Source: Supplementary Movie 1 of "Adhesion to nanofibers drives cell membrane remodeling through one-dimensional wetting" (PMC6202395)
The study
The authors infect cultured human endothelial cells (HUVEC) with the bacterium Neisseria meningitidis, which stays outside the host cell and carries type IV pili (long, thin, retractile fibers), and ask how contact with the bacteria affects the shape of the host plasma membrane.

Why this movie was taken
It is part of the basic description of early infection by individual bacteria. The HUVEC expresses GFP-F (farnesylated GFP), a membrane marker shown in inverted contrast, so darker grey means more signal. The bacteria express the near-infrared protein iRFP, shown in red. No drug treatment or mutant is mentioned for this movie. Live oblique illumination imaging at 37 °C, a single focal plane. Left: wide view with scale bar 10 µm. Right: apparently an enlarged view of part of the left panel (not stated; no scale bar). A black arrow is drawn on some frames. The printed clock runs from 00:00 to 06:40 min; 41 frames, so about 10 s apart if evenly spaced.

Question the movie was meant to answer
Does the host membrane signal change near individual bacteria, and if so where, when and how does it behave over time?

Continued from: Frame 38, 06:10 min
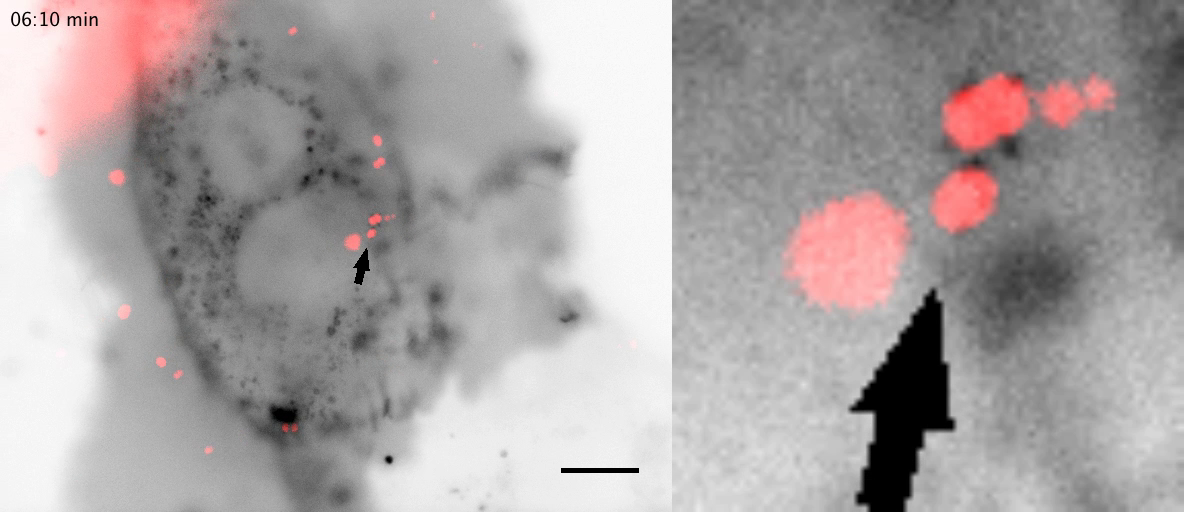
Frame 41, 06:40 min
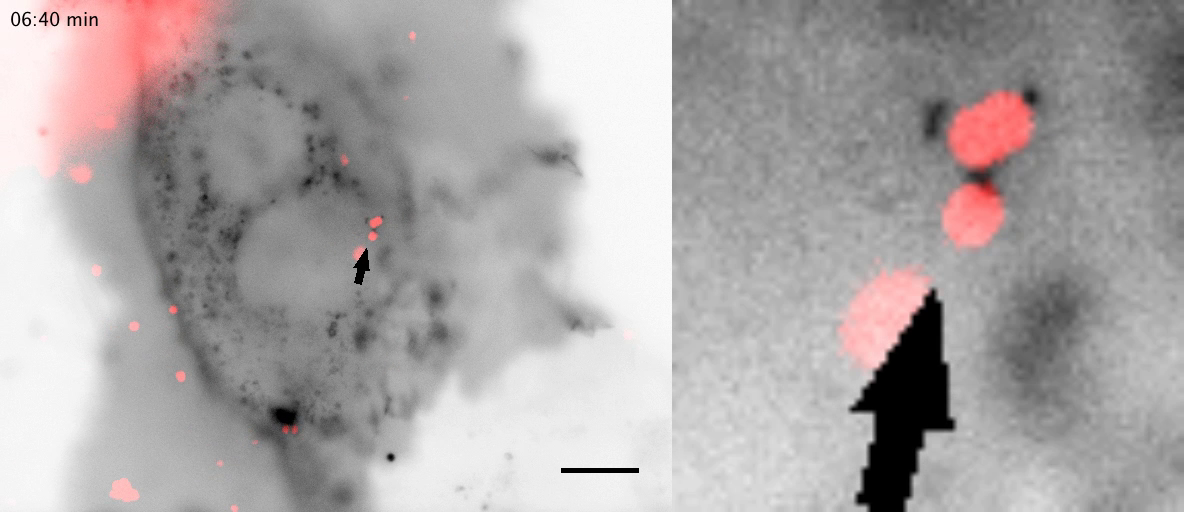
The endothelial membrane now projects away from the diplococcus as well as filling the gap. At 06:20 GFP-F forms a branched enrichment in the widened gap, with a strong spot at the diplococcus's far tip. By 06:30 the gap signal is compact against the rounded bacterium, and a discrete spot appears beyond the diplococcus's outer side, with a fainter deposit nearer its surface. At 06:40 that outer spot has become a short rod, about 0.9 µm long and still slightly detached, the tip spot is back and the gap focus persists.

A rod clear of the bacterial body fits membrane spread along pili reaching outward, probably by adhesion. Actin is unlabelled here, but a companion recording from the same study shows no LifeAct enrichment at similar deposits, and other work finds that blocking actin polymerization does not prevent this remodeling (PMC13458072), which makes an actin-driven protrusion less likely.

The newcomer near the diplococcus is gone by 06:20, supporting loose tethering; the blurred one shifts without gaining enrichment. Across the movie, a small adherent group is enough for local remodeling, starting 20 to 30 seconds after arrival and renewed over tens of seconds. A truly solitary bacterium remains untested.

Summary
The endothelial plasma membrane deformed repeatedly at a small group of meningococci held on its surface. GFP-F reports where membrane accumulates in the focal plane. Before 01:40 the enlarged region held no lasting bacteria, only a mobile, soft membrane patch. A rounded bacterium arrived at 01:40 and a probable diplococcus was distinct beside it by 01:50. Neither had a compact deposit until 02:10, when several GFP-F spots appeared on both. Deposits then recurred in the gap between the two (02:40, 03:00–03:30, 03:50–05:40, 06:10–06:40), at the diplococcus's far end (02:30, 03:30–04:10) and around other edges, with many spots away from the gap lasting only 10–40 seconds. At 06:40 a membrane rod about 0.9 µm long stood slightly clear of the diplococcus while the gap focus persisted.

Probably the membrane adheres to and spreads along type IV pili, as proposed from other work (PMC12647851, PMC13458072), then retreats or leaves focus as pili move or retract; this movie labels neither pili nor actin. The older anchored pair kept its intense patch throughout, while many bacteria came and went.

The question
Partly answered. Host membrane signal does change beside individual adherent bacteria: within 20 to 30 seconds of arrival, as discrete deposits on their edges, in the gap between them and slightly beyond their bodies, repeatedly appearing and fading. Compare the bare contact at 01:40 with 02:10, the many deposits at 03:30, the ring of foci on the rounded bacterium at 04:40, its nearly bare outer edges at 05:20 and the projecting rod at 06:40. Once the bacteria had settled, almost all strong compact deposits in the enlarged region (99 of 100, counted at each time point) lay within about 0.75 µm of the two bodies, whereas the preceding 110 seconds gave one, inside the soft patch. This makes passing endosomes unlikely. The movie shows neither pili nor the force-generating machinery, and one focal plane cannot separate retraction from loss of focus. It follows one small group in one cell, without a non-piliated control, so neither a solitary bacterium nor pilus dependence is tested.

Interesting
First, neighbouring bacteria differ. Two newcomers near the group, from 05:20, gained no clear GFP-F enrichment over tens of seconds. One was blurred and may lie above the membrane, but the other was about as sharp as the responding rounded bacterium, so focus alone does not readily explain it. The response may need firm pilus engagement rather than proximity. Moderately sure of the difference, unsure of the cause. Test with volumetric imaging and labelled pili, comparing piliated and non-piliated strains.

Second, membrane deposits turn over while bacteria stay attached, and the gap signal sometimes changes as bacterial spacing changes. Pilus retraction might help renew these sites. In single companion recordings from the same study, deposits barely changed over 10 seconds around retraction-deficient pilT bacteria but fluctuated around wild-type ones, and still did so after cytochalasin D. Fairly sure of the turnover; the link to retraction is supported but rests here on one movie per condition. Test with faster two-channel imaging of many bacteria, tracking pili and membrane together.

Third, the anchored pair keeps a far larger, steadier patch than the new group. It could be a mature response or a membrane structure that predated the bacteria. Low confidence, because its origin was not recorded. Test by imaging from first contact for longer, with endosomal and actin markers.

